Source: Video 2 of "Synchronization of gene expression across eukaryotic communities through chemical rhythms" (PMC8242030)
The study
The authors put a synthetic circuit built from two bacterial receptors into budding yeast (Saccharomyces cerevisiae). IacR, made into an activator, senses auxin (IAA); MarR, made into a repressor, senses salicylic acid (SA). Together they control a short-lived green fluorescent reporter (dEGFP). Yeast colonies grow in traps of a microfluidic device under repeated changes of IAA and SA.

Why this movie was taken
It is part of the experiments in which the period of chemical stimulation was varied. Left half: "8h stimulus"; right half: "4h stimulus" (taken to be the stimulation period). Each half has three rows, apparently three separate colonies, with transmitted light (DIC) on the left and fluorescence on the right. Cyan/blue-white is dEGFP; red is constitutive mCherry, used to mark growing cells. 40x objective, one image every 10 min; printed clock 0 to 63.08 h. No scale bar; the times when the chemicals change are not marked.

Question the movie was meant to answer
How does reporter fluorescence change over time in separate colonies, and how does this compare between colonies and between the two stimulation periods?

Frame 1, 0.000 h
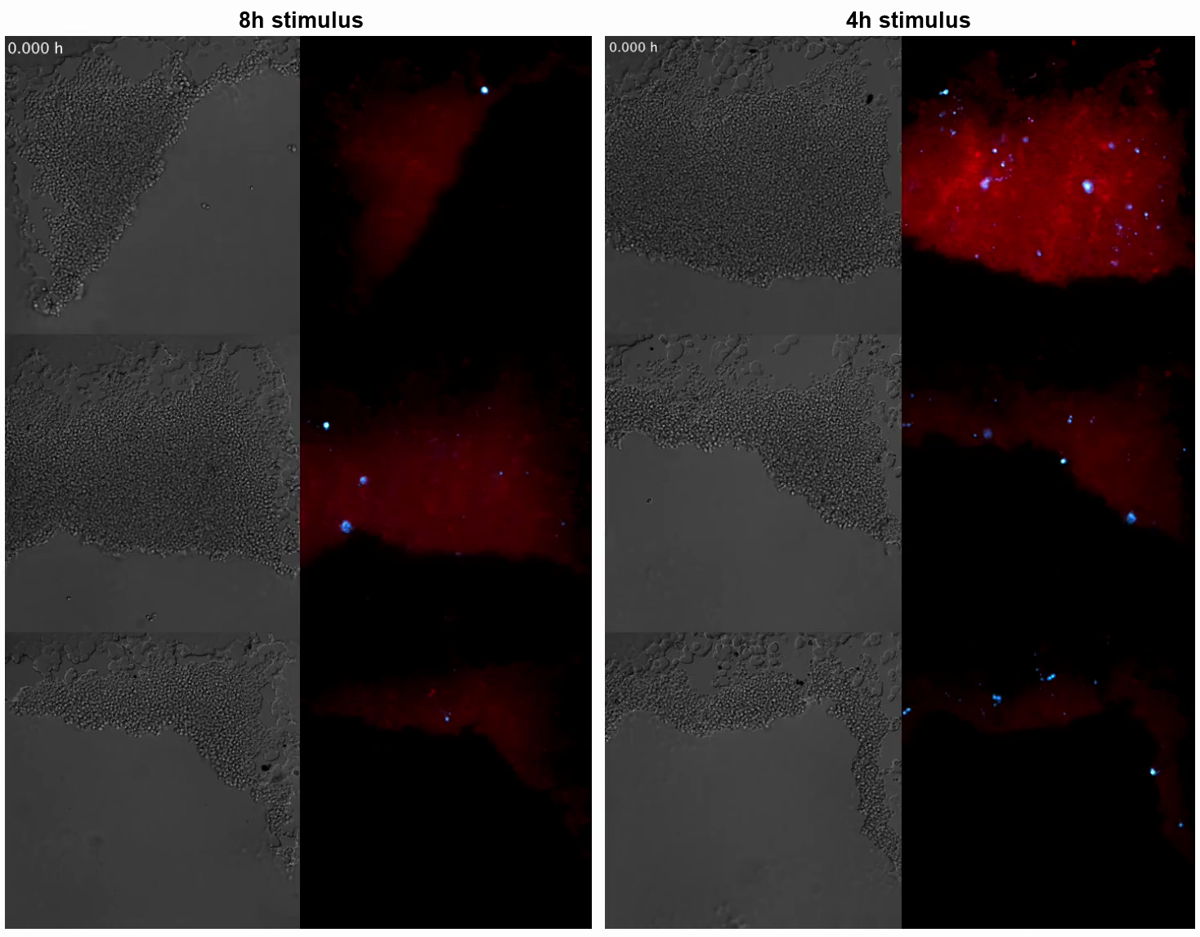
Each colony is a packed population of budding yeast, every cell carrying the same synthetic circuit. MarR, built as a repressor, should hold the dEGFP promoter down until salicylic acid binds it and loosens its grip on DNA. IacR, built as an activator, makes transcription depend on auxin; its bacterial form releases DNA when bound by ligand, so auxin may withdraw activation here, though the movie alone cannot establish that sign. Because dEGFP is degraded quickly and diluted by division, its level should follow recent promoter activity, falling soon after transcription stops. The experiment probes whether separate colonies, linked only by the shared chemical rhythm, switch together, and whether they can follow a 4 h cycle as well as an 8 h one.

At the start, the circuit is essentially off: mCherry marks all six colonies, but dEGFP is undetectable across nearly all cells. The few intense spots are single cells or small clumps, possibly escapees from repression or dying, autofluorescent cells. The colonies differ in size, and all have open space to grow into. mCherry is much stronger in the top 4 h colony, perhaps from denser cell layers or higher expression, so the colonies do not start out identical.

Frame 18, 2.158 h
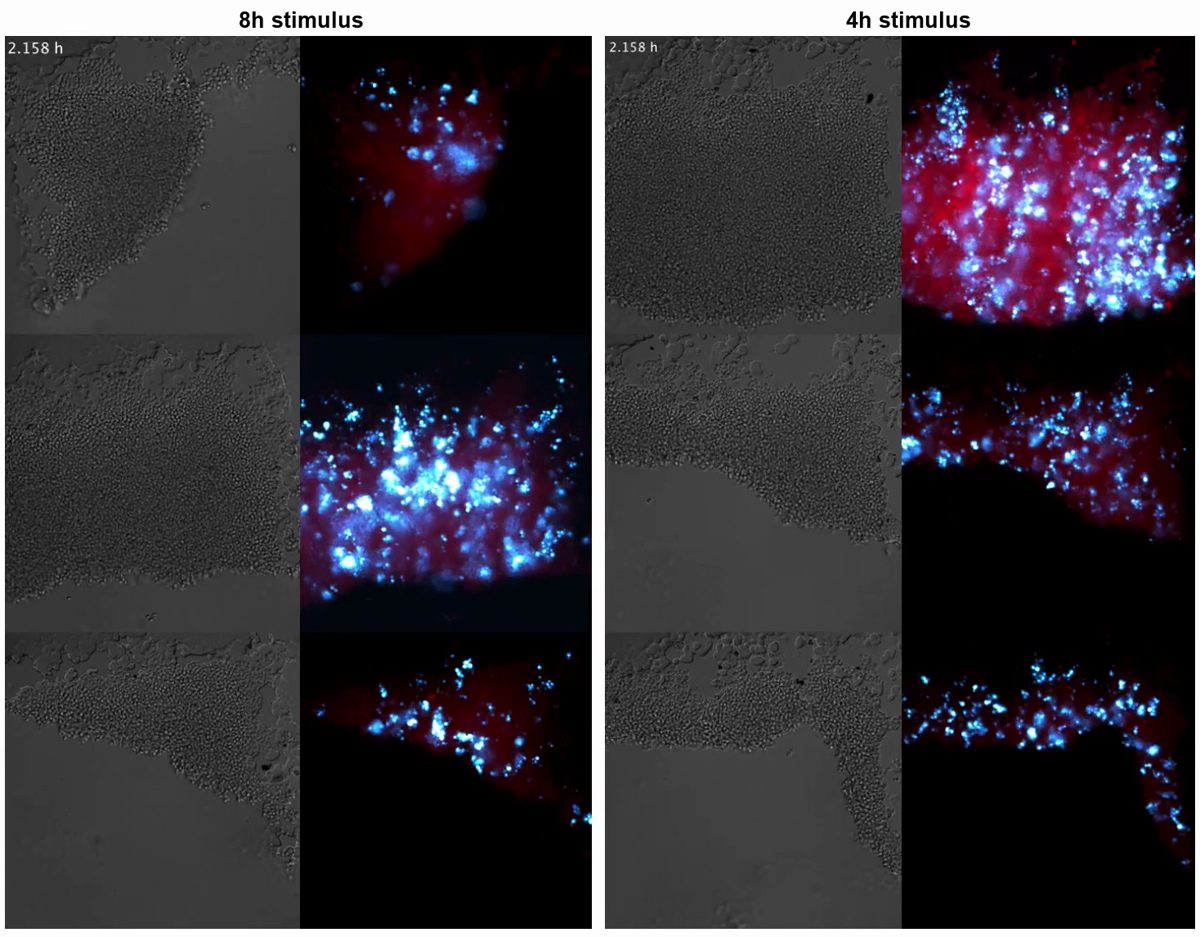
All six colonies switch on dEGFP within the same two hours, as expected if the medium has moved to the state that frees the promoter from MarR and lets IacR activate it. The cells barely change for the first 20 min. New dEGFP-positive cells appear at about 0.7-1 h, and the signal then climbs without a plateau, still rising at 2.2 h in every colony. That lag probably covers inducer exchange, derepression, transcription, translation and dEGFP maturation.

Within each colony, the response is uneven: very bright cells lie beside mCherry-positive cells with little or no dEGFP, and much of the top 8 h colony stays dark. In the top 4 h colony, responders form patches and streaks running toward its growing edge, perhaps related cells sharing receptor levels or gene dosage, although uneven chemical delivery could contribute. That edge advances, so dEGFP synthesis is outpacing degradation and dilution by growth. The two periods cannot yet be told apart, since both are in their first rise.

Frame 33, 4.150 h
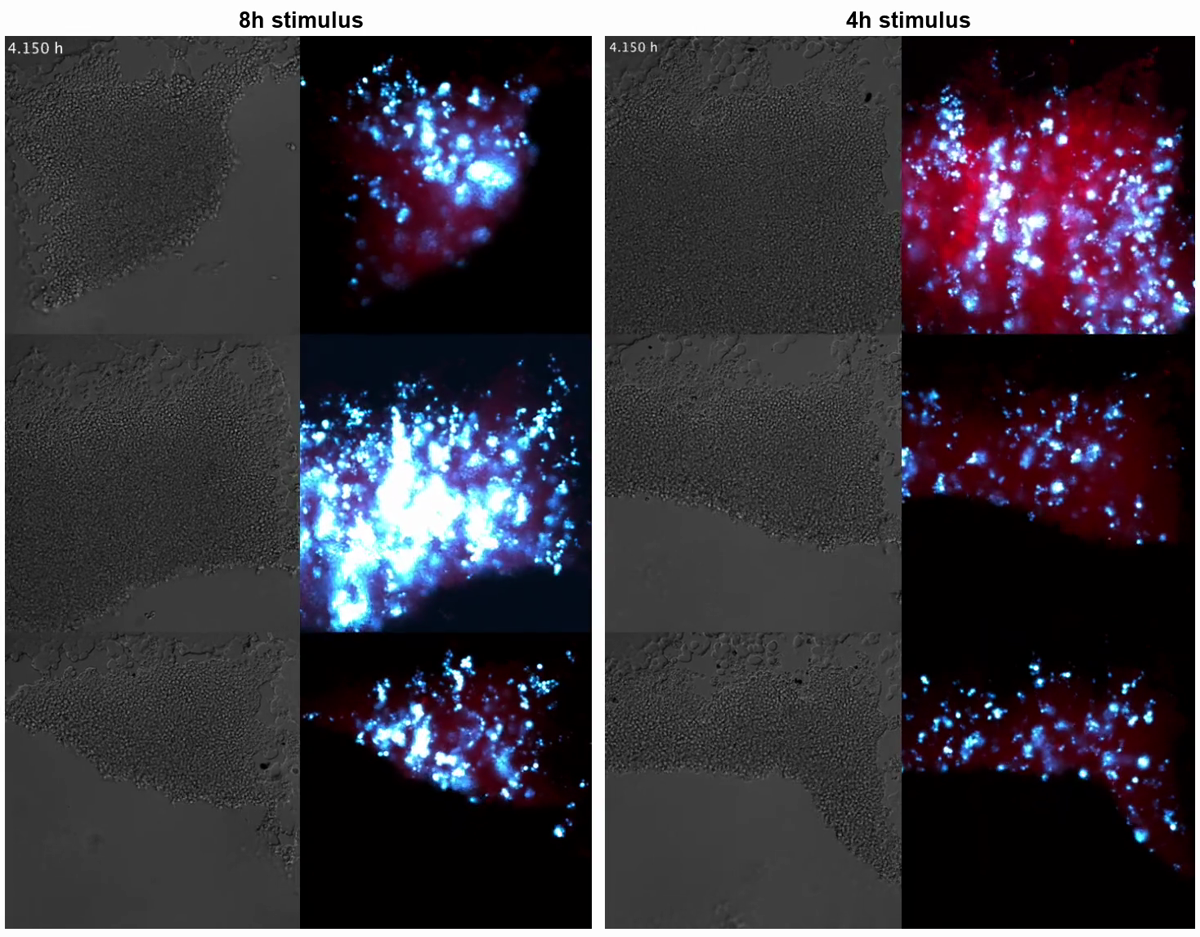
The two stimulation periods now separate: the 8 h colonies keep accumulating dEGFP while the 4 h colonies have begun to shut it off. This fits an "on" phase of about half a period, so the 4 h cells would have lost the permissive medium near 2 h, although the switch itself is not marked. Their dEGFP keeps climbing to a peak at about 2.9-3.2 h, and only then falls. The lag probably reflects chemical exchange, leftover mRNA and maturing protein, before degradation and dilution in the still-advancing colonies win.

Shutdown is incomplete at 4.15 h. Weak responders have faded into the mCherry background, but the brightest cells remain lit, perhaps because they started with more reporter or repress more slowly.

In the 8 h colonies, more cells join and existing responders brighten; the middle colony saturates the display, hiding much of any further rise there. Part of the dark region in the top 8 h colony now glows, so some of those cells were slow or weak responders rather than incapable ones.

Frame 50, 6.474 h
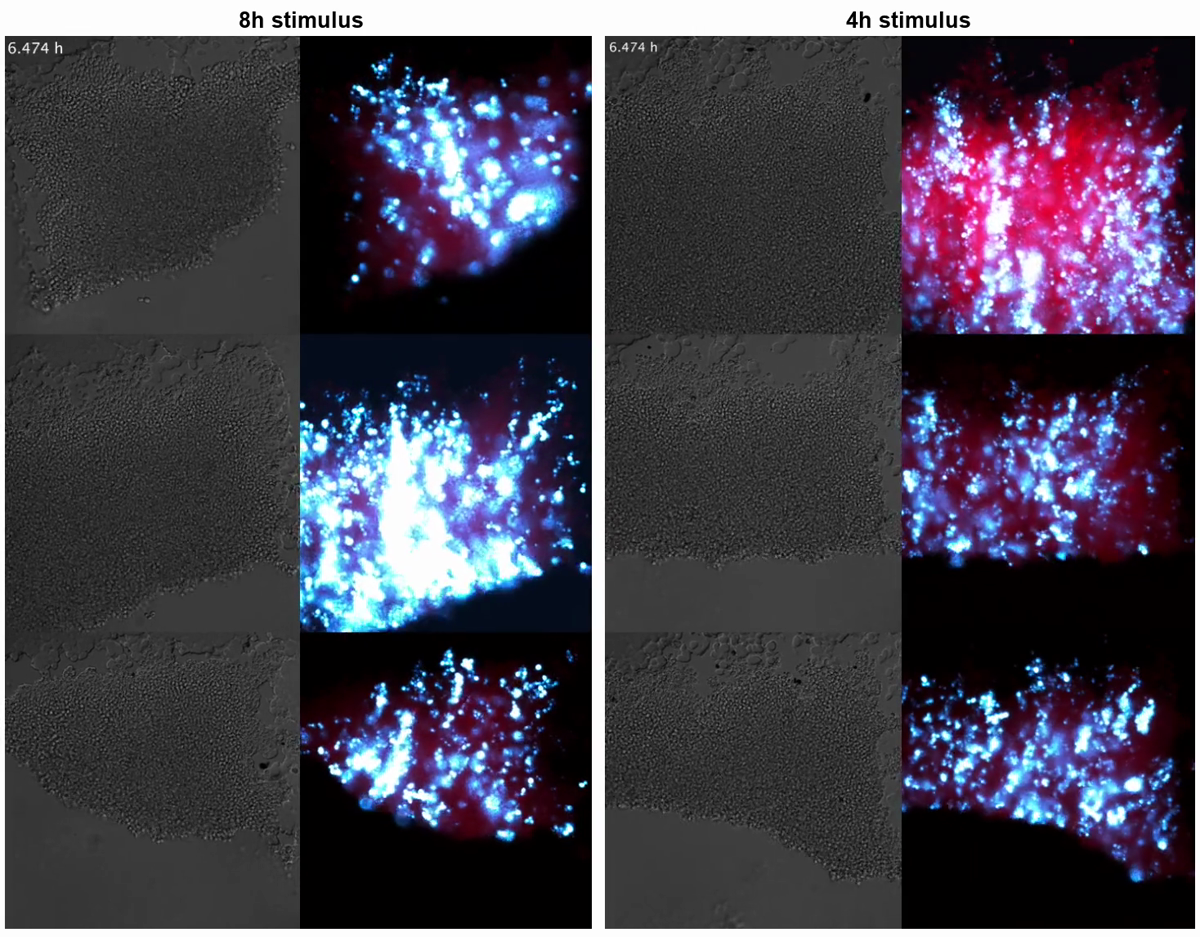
The circuit reverses in both groups, in opposite directions. The 4 h colonies keep losing dEGFP to a trough at about 5.2-5.3 h, leaving mainly the brightest cells lit. They relight from about 5.6 h and climb steeply to 6.5 h, showing that repression is reversible and many cells can fire again. The two rises begin about 4.5 h apart, so the cells probably respond with a similar delay, near an hour, each time the permissive medium returns, if the chemical cycle runs a little longer than 4 h on this clock. In the top 4 h colony, dEGFP returns in similar streaks, so responsiveness seems to persist locally, probably within lineages.

The 8 h colonies keep gaining dEGFP until about 6.0 h and have only just turned over by 6.5 h, when the saturated area in the middle colony starts to break up and weaker cells dim. An off switch near 4 h would fit, with leftover mRNA and maturing reporter delaying the drop by more than an hour. Since all the colonies are still expanding, these opposite trends argue against growth alone setting the signal.

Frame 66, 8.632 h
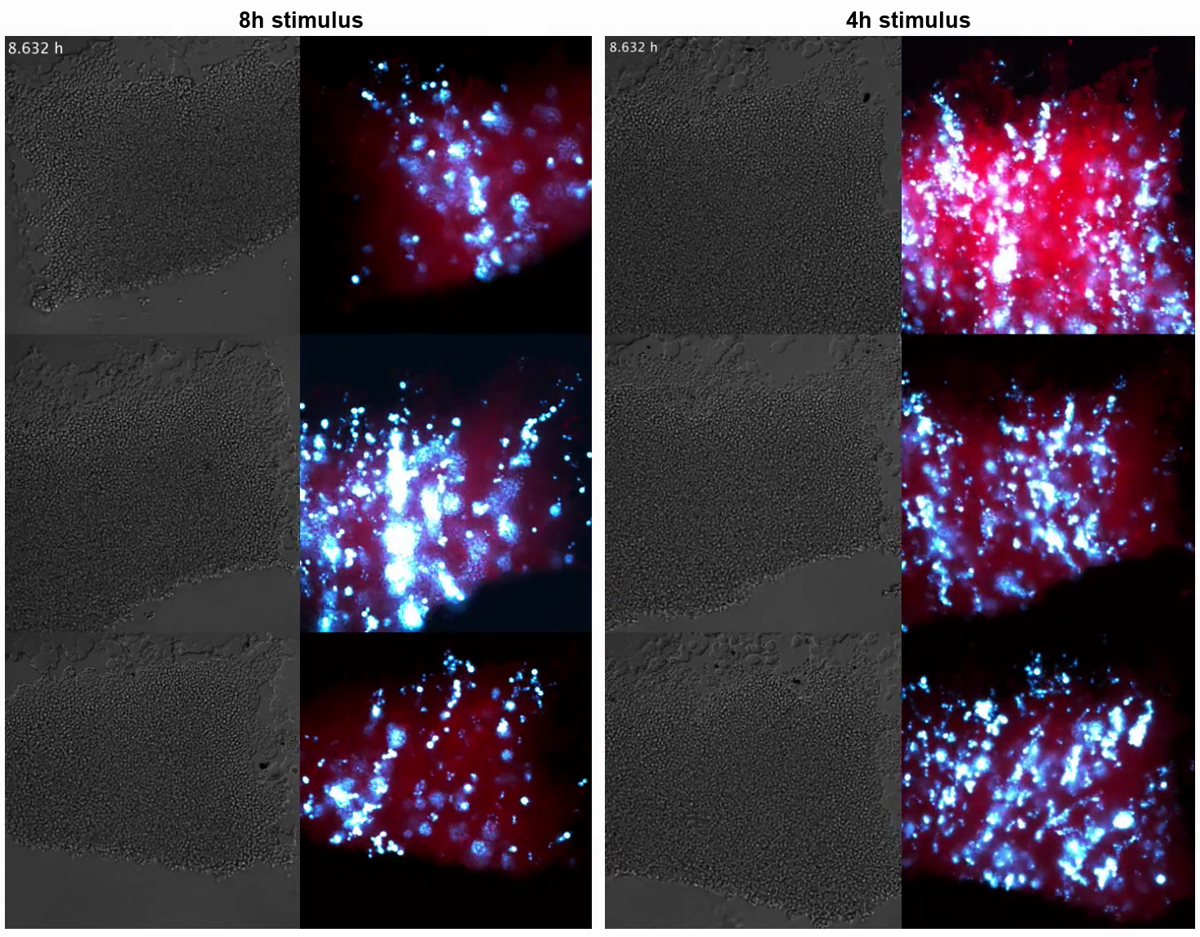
The 4 h colonies complete a second pulse and start shutting down again, while the 8 h colonies are still in their first long shutdown. In the 4 h group, dEGFP peaks at about 7.1-7.5 h and fades by 8.6 h, weak responders first. The fall comes more than an hour after a presumed off switch near 6 h, as if transcripts and maturing reporter carry synthesis forward. The peaks are a little over 4 h apart, consistent with following the stimulus at a fixed delay.

The 8 h colonies decline without relighting; in the middle one, the saturated mass thins to separate bright streaks. Next "on" phase, if due near 8 h, would not yet show.

Isolated cells at the ragged rear margins stay bright through both phases, so they are probably stressed or non-dividing cells that dilute or degrade dEGFP poorly. A bright edge cluster vanishes from the top 8 h colony after 8.1 h, perhaps washed away, but interior cells also fade, so cell loss cannot explain the overall decline.

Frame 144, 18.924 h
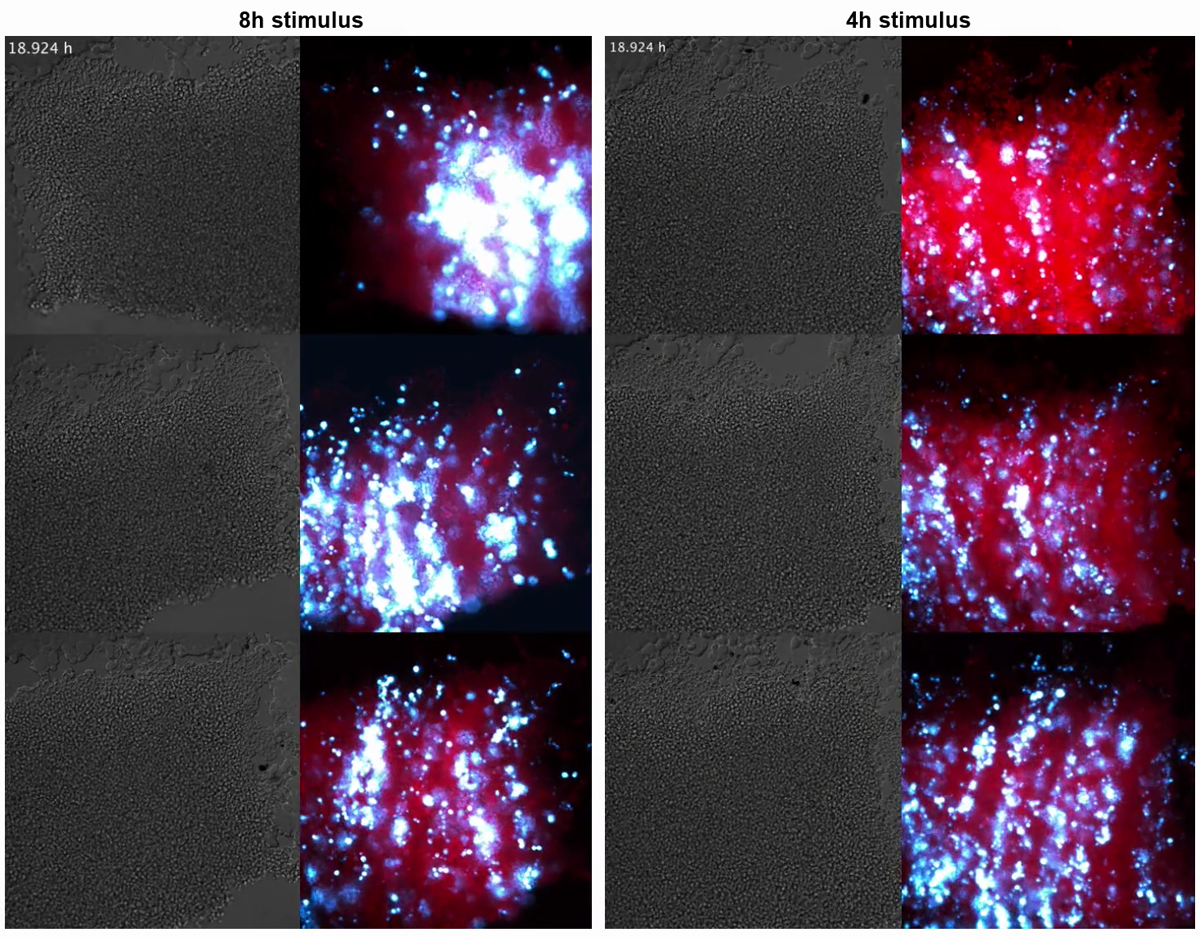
The 8 h colonies complete a second, larger pulse, while the 4 h colonies fire two shorter ones. In the 8 h group, dEGFP bottoms out near 10.1 h, is strongly rekindled by 12 h, peaks at about 14.1-14.6 h and falls to 18.9 h. All three colonies follow this order, which supports a shared chemical cue. The second rise starts about 9 h after the first, and 4 h pulses come about 4.4 h apart. Since both groups are stretched by about a tenth, the chemical cycles, or the printed clock, probably run long, leaving the circuit's own delay roughly constant.

The top 8 h colony, sparse earlier, now saturates the display, so responsive lineages may have expanded. One flank, where cells are spread thinly enough to resolve singly, stays much dimmer in both dEGFP and mCherry, though its cells pulse in step. Shutdown is incomplete at 18.9 h, with more dEGFP left than at 10.1 h in every colony, as a larger reporter store would predict.

The 4 h colonies peak near 11.5 and 15.9 h, dipping at about 14.3 and 18.7 h. The second of these pulses is lower in all three, so amplitude is falling.

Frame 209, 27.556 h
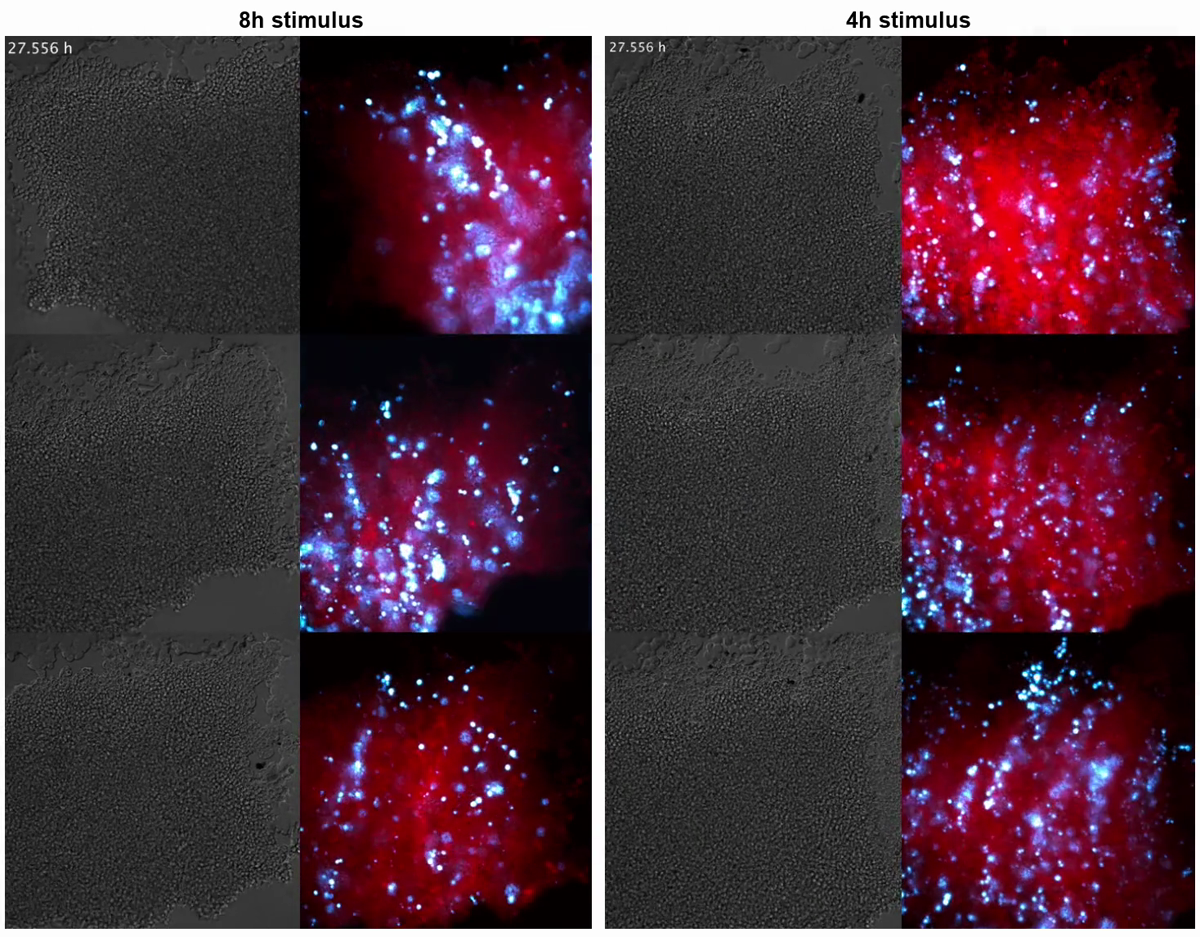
The 8 h colonies complete a third pulse while the 4 h colonies complete two more, so both groups still follow their own rhythm after a day. The 8 h cells relight from their incomplete shutdown, carry most dEGFP near 23.1 h and then decline to near a trough at 27.6 h. Their dEGFP is now well below its 18.9 h level while mCherry remains strong, so promoter shutoff, reporter degradation and dilution explain the fall better than cell loss. The third pulse is only about half the second in the bottom 8 h colony, so the colonies share timing but not amplitude.

The 4 h colonies peak near 20.2 and 24.7 h, with troughs near 22.8 and 27.3 h. The top colony recovers some height at 24.7 h, but all three stay well below their 11.5 h pulse.

In the top 8 h colony, the thin, dim flank lights only in scattered cells. An mCherry-positive, dEGFP-poor pocket persists inside the bright mass even at the 23 h peak, perhaps poor-responding lineages displaced by growth. In the bottom 4 h colony, a cluster gathering at the ragged margin stays partly bright through shutdown, probably slow-growing cells that clear dEGFP poorly.

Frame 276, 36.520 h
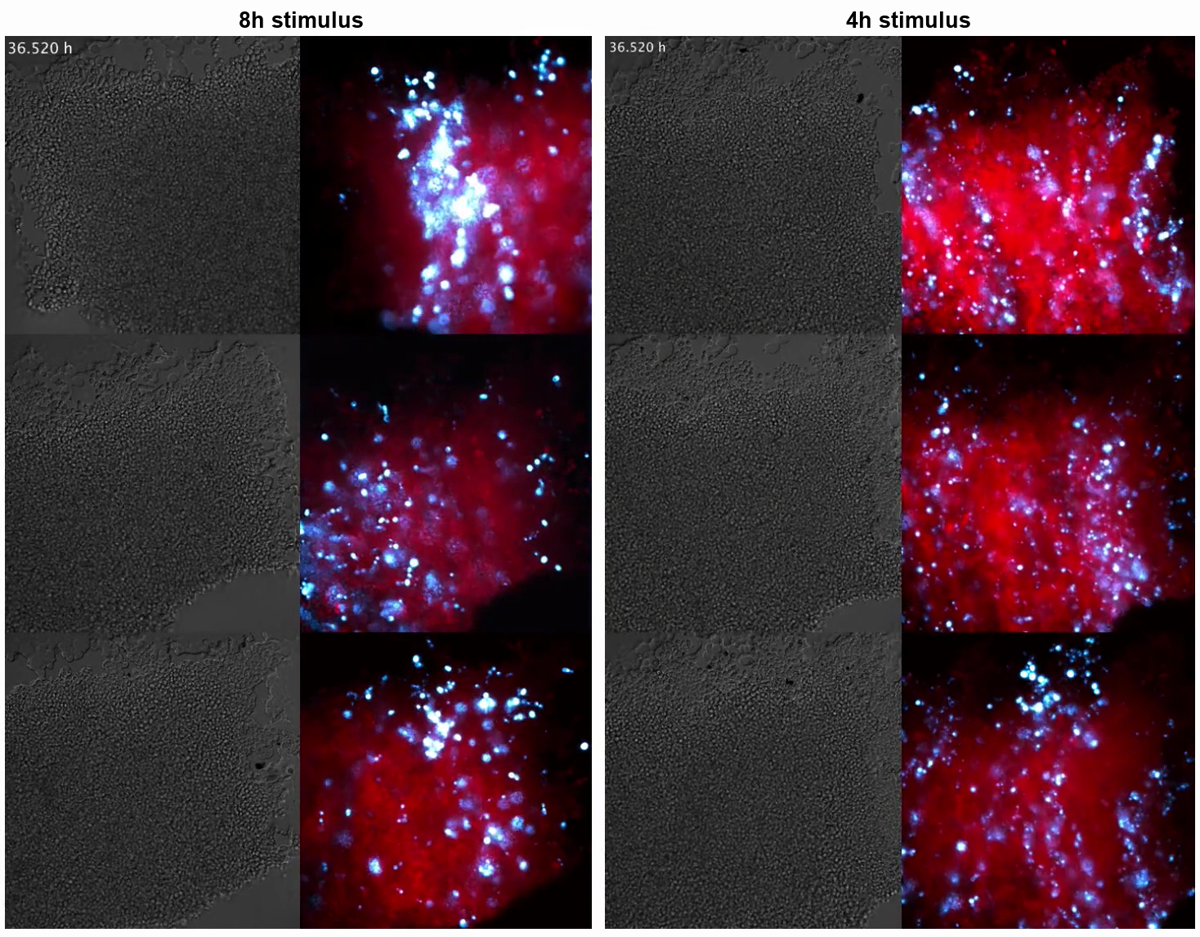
The circuit still fires to its imposed rhythm after a day and a half: the 8 h colonies complete one large pulse and the 4 h colonies two shorter ones. In the 8 h group, dEGFP climbs through 29-30.5 h, is highest near 32 h and collapses by 36.5 h, while the 4 h cells are bright near 29 and 33.7 h and dim between. At half height the 8 h pulse lasts about 4-5 h and a 4 h pulse about 2 h; the longer permissive phase probably lets more dEGFP accumulate before shutdown. Pulses remain about 8.9 and 4.4 h apart, so the delay behind the drive is not growing.

In the top 8 h colony, the strongest responders form a narrow band beside mCherry-positive, weakly responding cells, consistent with lineages sorted by growth. Marginal clusters in both bottom colonies stay bright through shutdown even though the margins as a whole dim, again suggesting slow reporter clearance in a subset of cells there.

